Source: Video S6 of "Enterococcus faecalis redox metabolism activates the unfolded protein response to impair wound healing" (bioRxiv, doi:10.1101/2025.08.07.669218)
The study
The authors infect cultured skin cells with the bacterium E. faecalis and ask how bacterial metabolism and the reactive oxygen species it releases affect host cell stress (the unfolded protein response) and cell migration.

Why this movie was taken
It is a scratch wound assay on confluent HaCaT human keratinocytes. Sheets were scratched with a pipette tip, then infected with wild-type E. faecalis OG1RF (label "WT", all four panels) for 3 h, washed, and given fresh medium with antibiotics. Panels: top left, medium only ("Media"); top right, hydrogen peroxide (H2O2, 250 µM); bottom left, catalase (100 units/ml), an enzyme that breaks H2O2 down to water and oxygen; bottom right, H2O2 plus catalase. Brightfield, 10x objective, no fluorescent marker; label colours only identify treatments. The methods give one image every 30 min for 45 h, with wound measurements reported to 27 h post-infection; the span shown here is unsure. No clock or scale bar is visible in the two frames checked.

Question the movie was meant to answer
How do the scratch edges and the cells of infected sheets behave over time under each of the four treatments, and do the treatments differ?

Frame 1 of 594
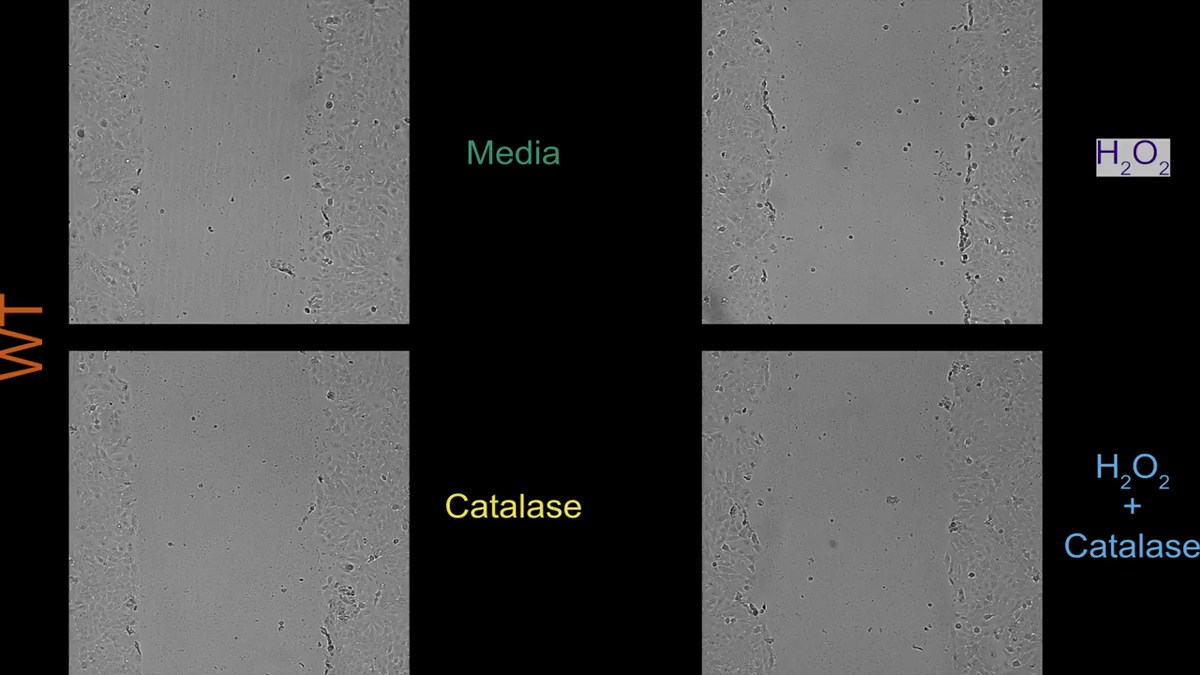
The HaCaT keratinocytes form four infected epithelial sheets, each torn open by a scratch and not yet visibly closing it. Normally, keratinocytes at such an edge extend actin-driven lamellipodia, grip the substrate through integrins and pull on followers through cell-cell junctions, so the sheet advances collectively. From other work, E. faecalis can release superoxide that becomes H2O2, which crosses membranes or enters through aquaporins. At low doses peroxide can act as a wound signal; in excess it oxidises proteins and can disturb folding in the ER, triggering the unfolded protein response. Catalase tests whether peroxide limits migration here, and H2O2 plus catalase tests whether any effect of the added oxidant depends on peroxide itself. There is no uninfected sheet to show normal closure.

At this point, cells behind the margins are still spread and packed together in all four treatments, so infection has not stripped the monolayers. Dark ridges and clumps along the edges are probably cells crushed or folded back by the pipette tip, and the round bodies in the gaps are probably detached or dying cells. The media wound starts slightly narrower, so edge advance will be a fairer comparison than remaining gap. Bacteria cannot be resolved at this magnification.

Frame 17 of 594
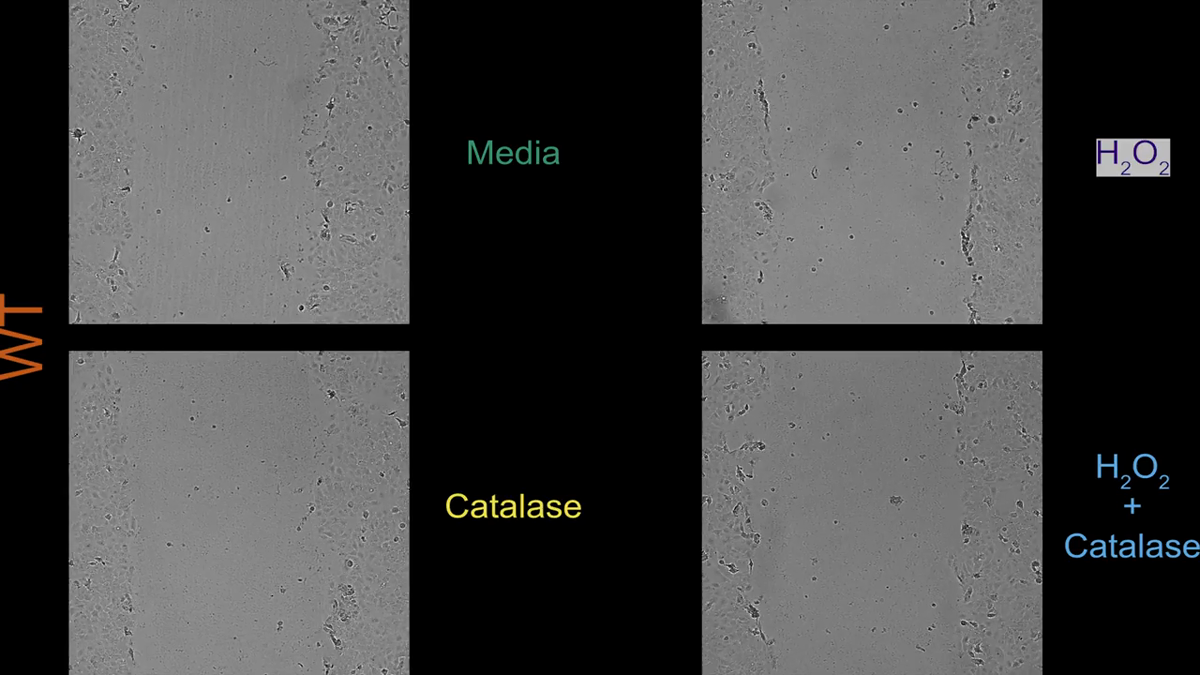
The infected sheets have not begun to close. Instead, their margins hold still or slip back slightly, away from the wound. In H2O2, the ridges of crushed cells on both sides shift a little outward while keeping their shape, and the H2O2 plus catalase margins do much the same. Probably the cut sheet's actomyosin tension, no longer balanced across the gap, is pulling weakly anchored edge cells back before new lamellipodia and integrin adhesions can hold them.

Within the sheets, more cells become dark, angular or compact, most clearly in media and in H2O2 plus catalase, and least in catalase alone. This suggests cells contracting or loosening from their neighbours, perhaps from infection stress or washing, though a small focus shift would also sharpen their outlines. Because media and H2O2 plus catalase both show it, added peroxide cannot be its only cause. It is too early to rank the treatments by migration.

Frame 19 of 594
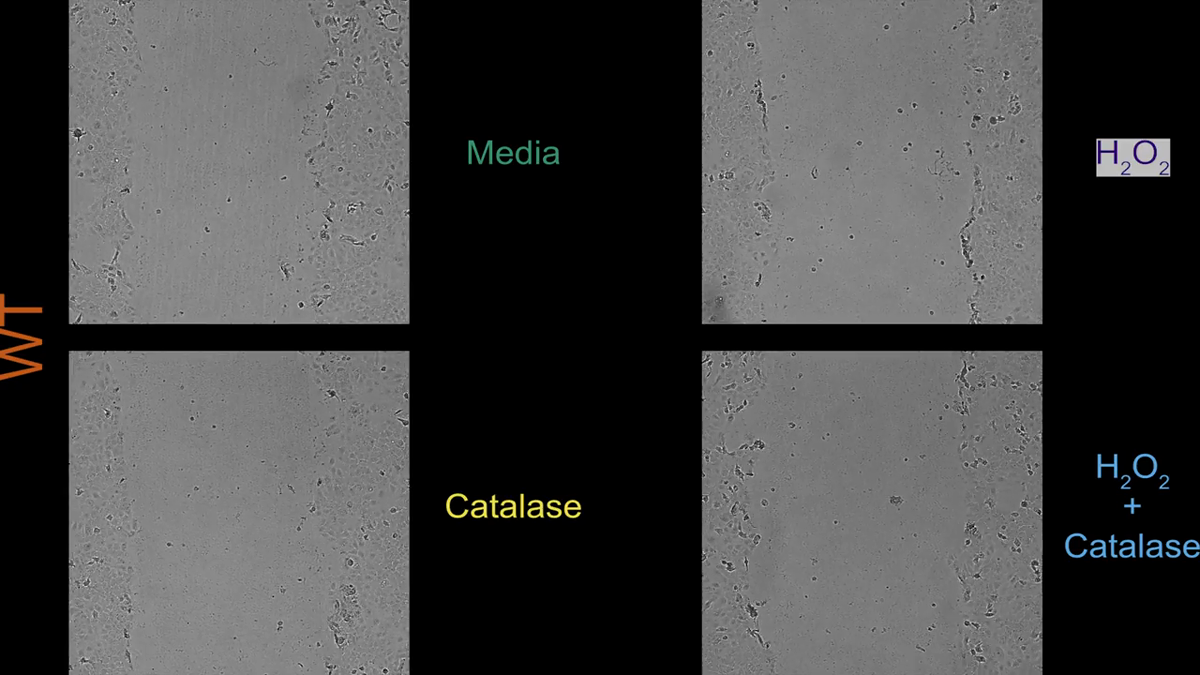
The infected keratinocytes are still contracting within their sheets rather than migrating. In H2O2 plus catalase, more cells on both sides of the wound become dark and compact, including cells well behind the margin, while many neighbours remain flat. Dark, rounded cells also become more evident in H2O2, mainly behind the ridge of crushed cells. Media changes less, and catalase alone still keeps the flattest sheet.

Because the debris in the gap stays about equally sharp, a focus shift now explains this less well. Probably actomyosin is pulling in cells whose adhesions to substrate or neighbours have weakened; early death or rounding for mitosis could look similar without a marker. If added peroxide were the sole cause, catalase should have spared the combined treatment, so infection, washing or well-to-well differences may contribute.

The margins hold their position in all four treatments, with no further retraction and no clear lamellipodial advance, so there is still no migration difference to compare.

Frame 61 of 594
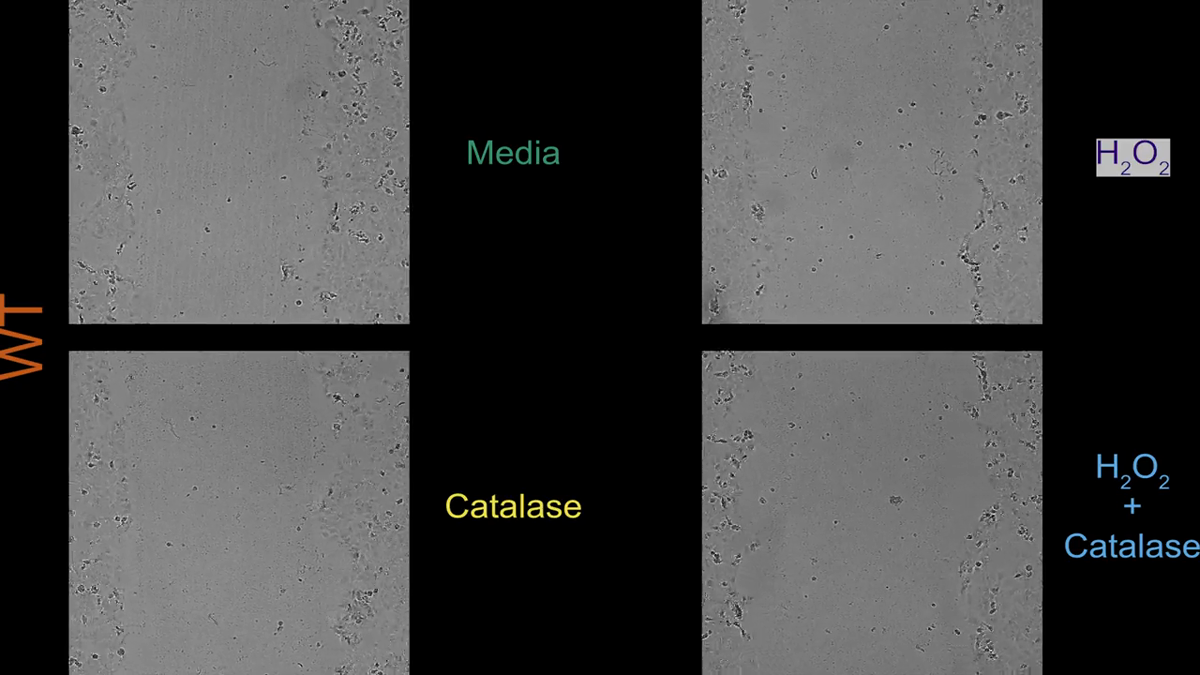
The infected sheets lose ground in this interval, and none is closing its wound. With H2O2 plus catalase both margins pull back and the gap widens by roughly a sixth; on the right a concave bay opens between two clumps, deepening late. The strip the cells leave is smooth, beside the speckled floor of the original scratch, so the old edge stays visible and the retreat is real, not only displaced debris. The H2O2 gap widens by about a tenth, mostly as the left margin withdraws. Media slips back unevenly. Catalase alone retreats least, chiefly at the upper right. Probably actomyosin contraction now outweighs weakened adhesion to the substrate; loss of edge cells could add to it.

Catalase alone, the flattest sheet earlier, also gains some dark, compact cells on both sides, so my earlier contrast with the other treatments was at least partly one of timing. Media gains some too. Death, contraction and mitotic rounding remain indistinguishable.

In H2O2, the ridges of crushed cells break into separate clumps, mainly late in the interval, probably as dying cells detach.

Packed cell outlines fade behind the margins in all four sheets. Uninfected sheets filmed the same way (Video S5) fade over the same frames, so this fading is not evidence that infection loosened the junctions.

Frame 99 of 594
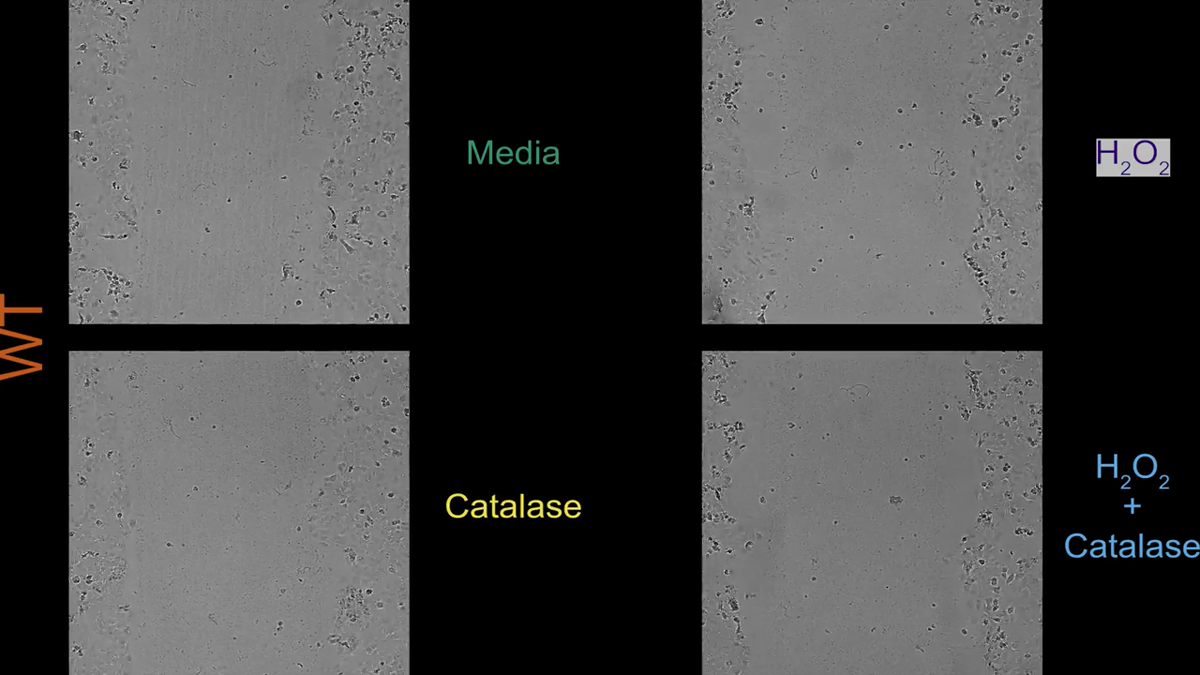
The infected sheets are still retreating in places, and none has begun net closure. In H2O2 the upper two-thirds of the left margin withdraws further, leaving a broad smooth strip between the cells and the speckled floor of the original wound, while its right margin roughly holds. In H2O2 plus catalase the left margin slips a little farther and the right holds, with the gap now about a third wider than at the start. In media the upper right margin also draws back, while the left holds. Contraction or weak adhesion therefore probably still outweighs forward traction. Clumps can ride on flatter cells, but here the flat cells beside them have left the same strip.

Behind the H2O2 ridge, the dark cells rearrange and some become angular or elongated, with only a small rise in their number. Catalase added with H2O2 shows no visible protection so far, whereas catalase alone has retreated least.

In catalase alone, flat cell outlines become clearer, mainly on the right, and similar faint outlines persist beside the lower left H2O2 margin. Some smooth areas inside the sheets were therefore occupied by attached, thinly spread cells, although the strips in front of the margins look empty. Those surviving cells could later supply the migrating front, but directed advance is not visible yet.

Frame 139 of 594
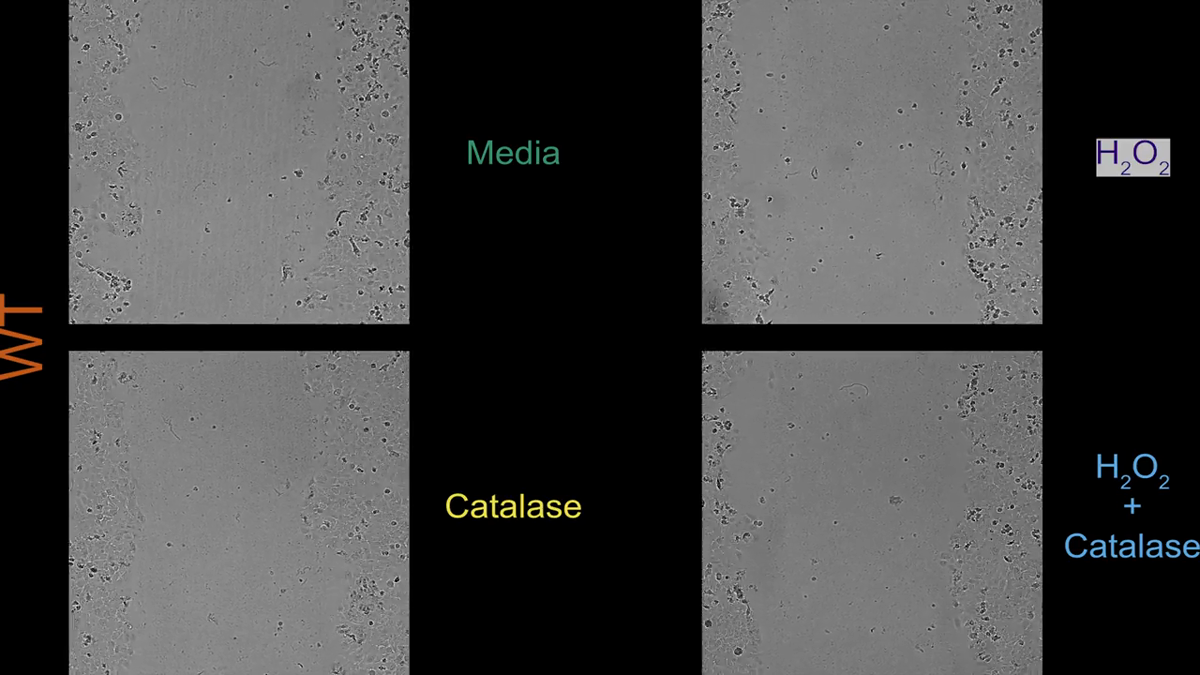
The infected sheets pass from retreat toward advance, earliest where catalase is present. In catalase alone, the left edge and a rounded front of closely packed cells on the right reach a little farther into the gap than before. In H2O2 plus catalase, the lower right sheet forms a comparable bulge and the lower left also begins to move in, while the upper left stays well behind the original edge. In H2O2 the upper left margin is still near its most withdrawn, with a wide empty strip before it, and the right margin begins to recover. In media the upper right margin first retreats a little more, so its gap is at its widest during this interval.

The turn probably means that protrusion and adhesion now start to match contraction, perhaps as oxidant and infection stress ease, though spreading alone could produce so small a gain. Flat, packed outlines reappear in all four sheets late in the interval, but uninfected sheets (Video S5) regain theirs over the same frames, so the sharper outlines do not by themselves show junctions being rebuilt; the moving fronts are the better evidence.

Dark round cells persist in every sheet, and advance is too slight and uneven to rank the treatments.

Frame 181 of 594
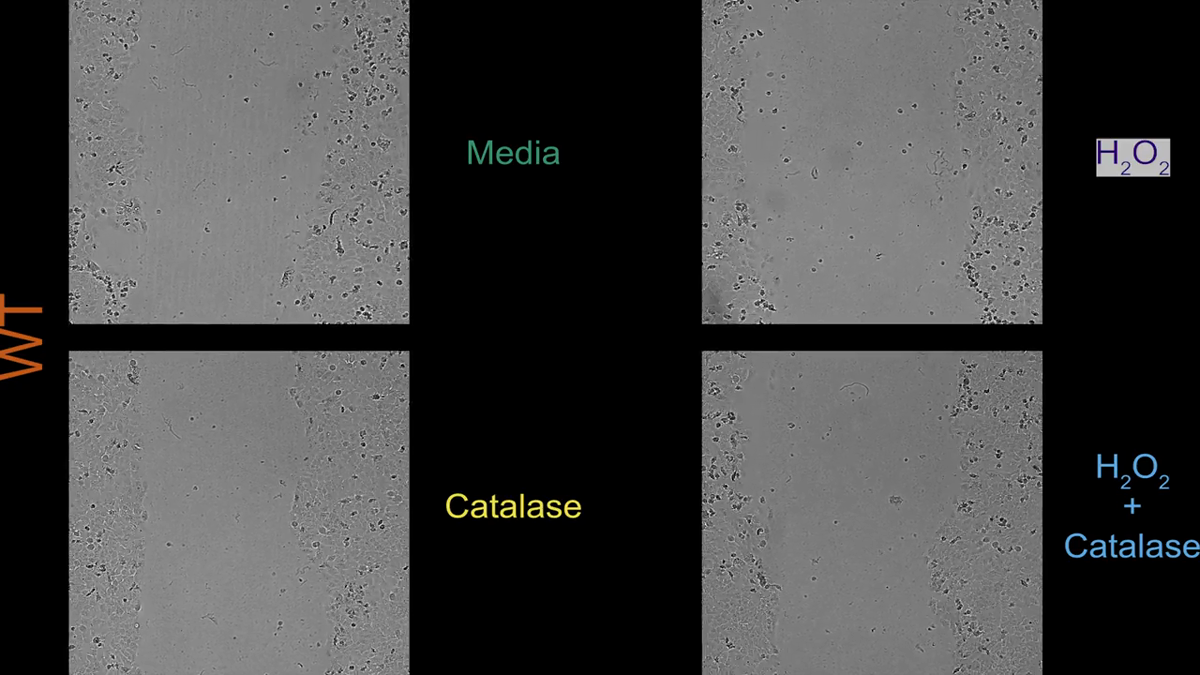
The infected keratinocyte sheets are now migrating, slowly and collectively, and the advance is clearest where catalase is present. In H2O2 plus catalase, the rounded front of flat, closely packed cells on the right moves steadily into the gap. The lower left margin follows, carrying dark clumps forward on it, the reverse of their earlier outward drift. Its lower fronts now pass the original scratch edge, while the upper left is still regaining lost ground. In catalase alone, the right front also gains ground while staying continuous, and the left gains less.

Because these cells advance without visibly separating, actin-driven protrusion and integrin traction are probably pulling followers through intact junctions. Sustained movement makes simple spreading a weaker explanation, though spreading or division behind the edge may contribute.

Media advances mainly on the right, and H2O2 a little on both sides, with its lower right ridge almost stationary; both are so far only recovering part of the ground they lost, and they differ too little to rank. This tentatively fits peroxide, whether added or left by infection, slowing migration and catalase relieving it, revising my earlier view that catalase added with H2O2 offered no visible protection. Compact cells persist in all four sheets, however, and differences between wells could still explain such small gaps.

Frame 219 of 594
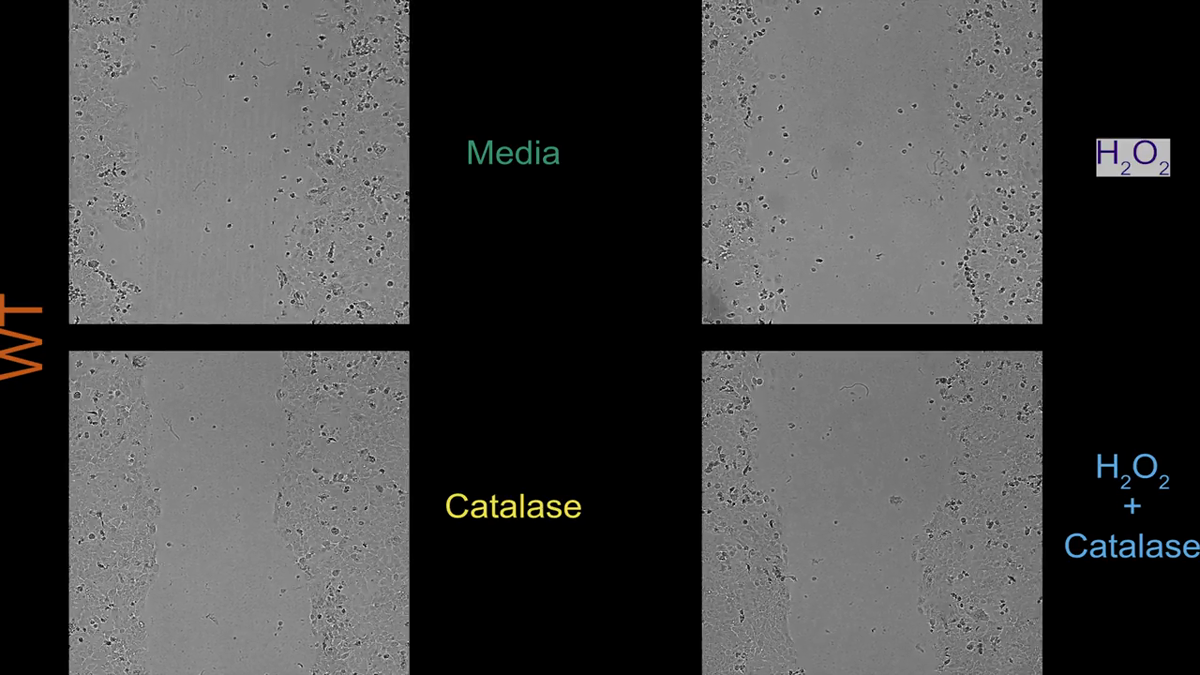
The infected keratinocytes keep closing their wounds as connected sheets, and catalase alone now advances from both sides. Its left front, which lagged before, pushes out a broad, shallow bulge, while the right front gains ground along its length, including the recessed lower part. In H2O2 plus catalase, the lower left margin and the right bulge also move inward. The gain is gradual and the edges stay unbroken, so leading cells are probably still gripping the substrate and pulling followers through their junctions. The bulges suggest that some groups pull harder or meet fewer obstructing dead cells.

In H2O2 the left front now moves too: flat cells spread back over much of the strip the sheet had abandoned, gaining at least as much as a single catalase front, while the right side and its lower ridge barely move. Media advances least in this interval, mainly on the right. Added peroxide therefore does not arrest these cells, and H2O2 no longer lags behind media. The useful contrast is between wells with catalase, whose fronts enter new ground, and wells without it, still recovering lost ground. Catalase probably removes peroxide left by infection as well as any added. Dark, compact cells persist in all four sheets, so their presence alone does not prevent migration.

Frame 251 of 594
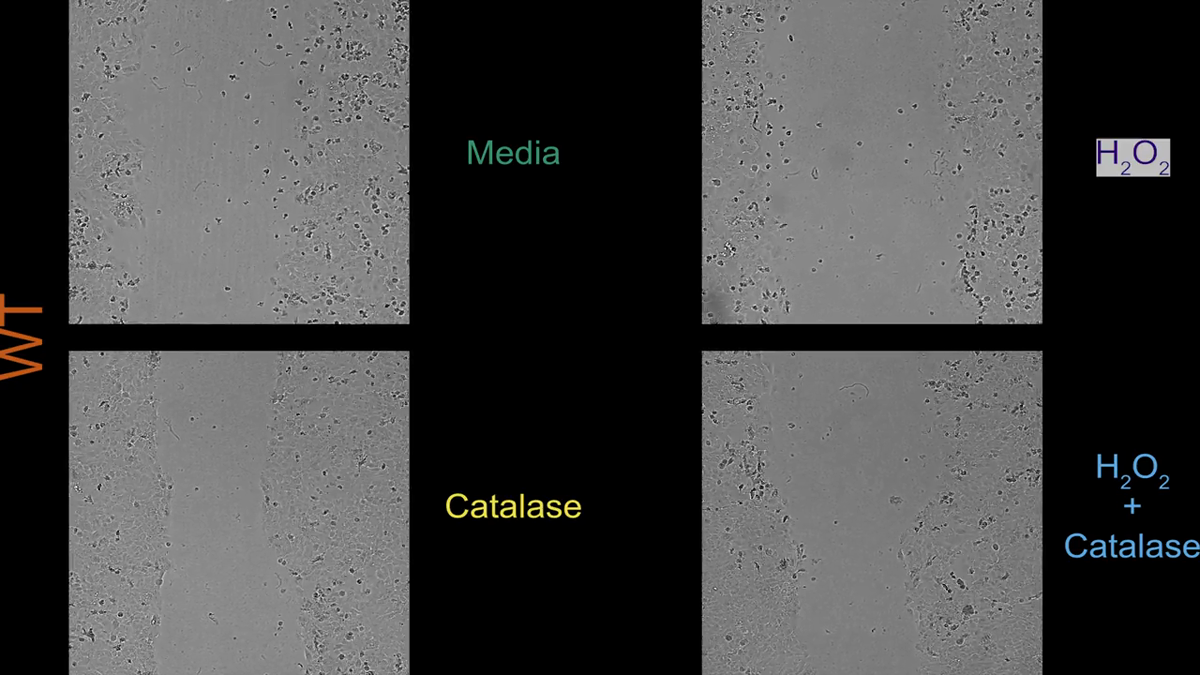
The infected keratinocytes keep migrating as connected sheets, and both catalase-treated wounds narrow from both sides. In catalase alone, the fronts gain ground gradually along most of their length, including the recessed lower right. In H2O2 plus catalase, the right bulge and lower left front push further in, while the upper margins lag. Many followers stay packed behind these fronts, so the sheets are probably advancing by shared traction rather than shedding single cells.

Media behaves differently. Dark, compact bodies keep accumulating along its right sheet and begin to appear scattered in the gap ahead of the cells, where few lay before. They are probably dying or detached cells released from the sheet. The ridge at the lower left also breaks into scattered clumps, flat cells occupy the margin, and the advance stays small and uneven. In the other three sheets the dark cells look fewer around this moment, but a slight focus change probably accounts for that.

H2O2 keeps gaining on both sides, about as fast as media: its left front continues over ground lost earlier, and its lower right ridge loosens and shifts slightly inward. Its cells are slowed relative to the catalase wells, not arrested, and debris may hinder them alongside any oxidant effect.

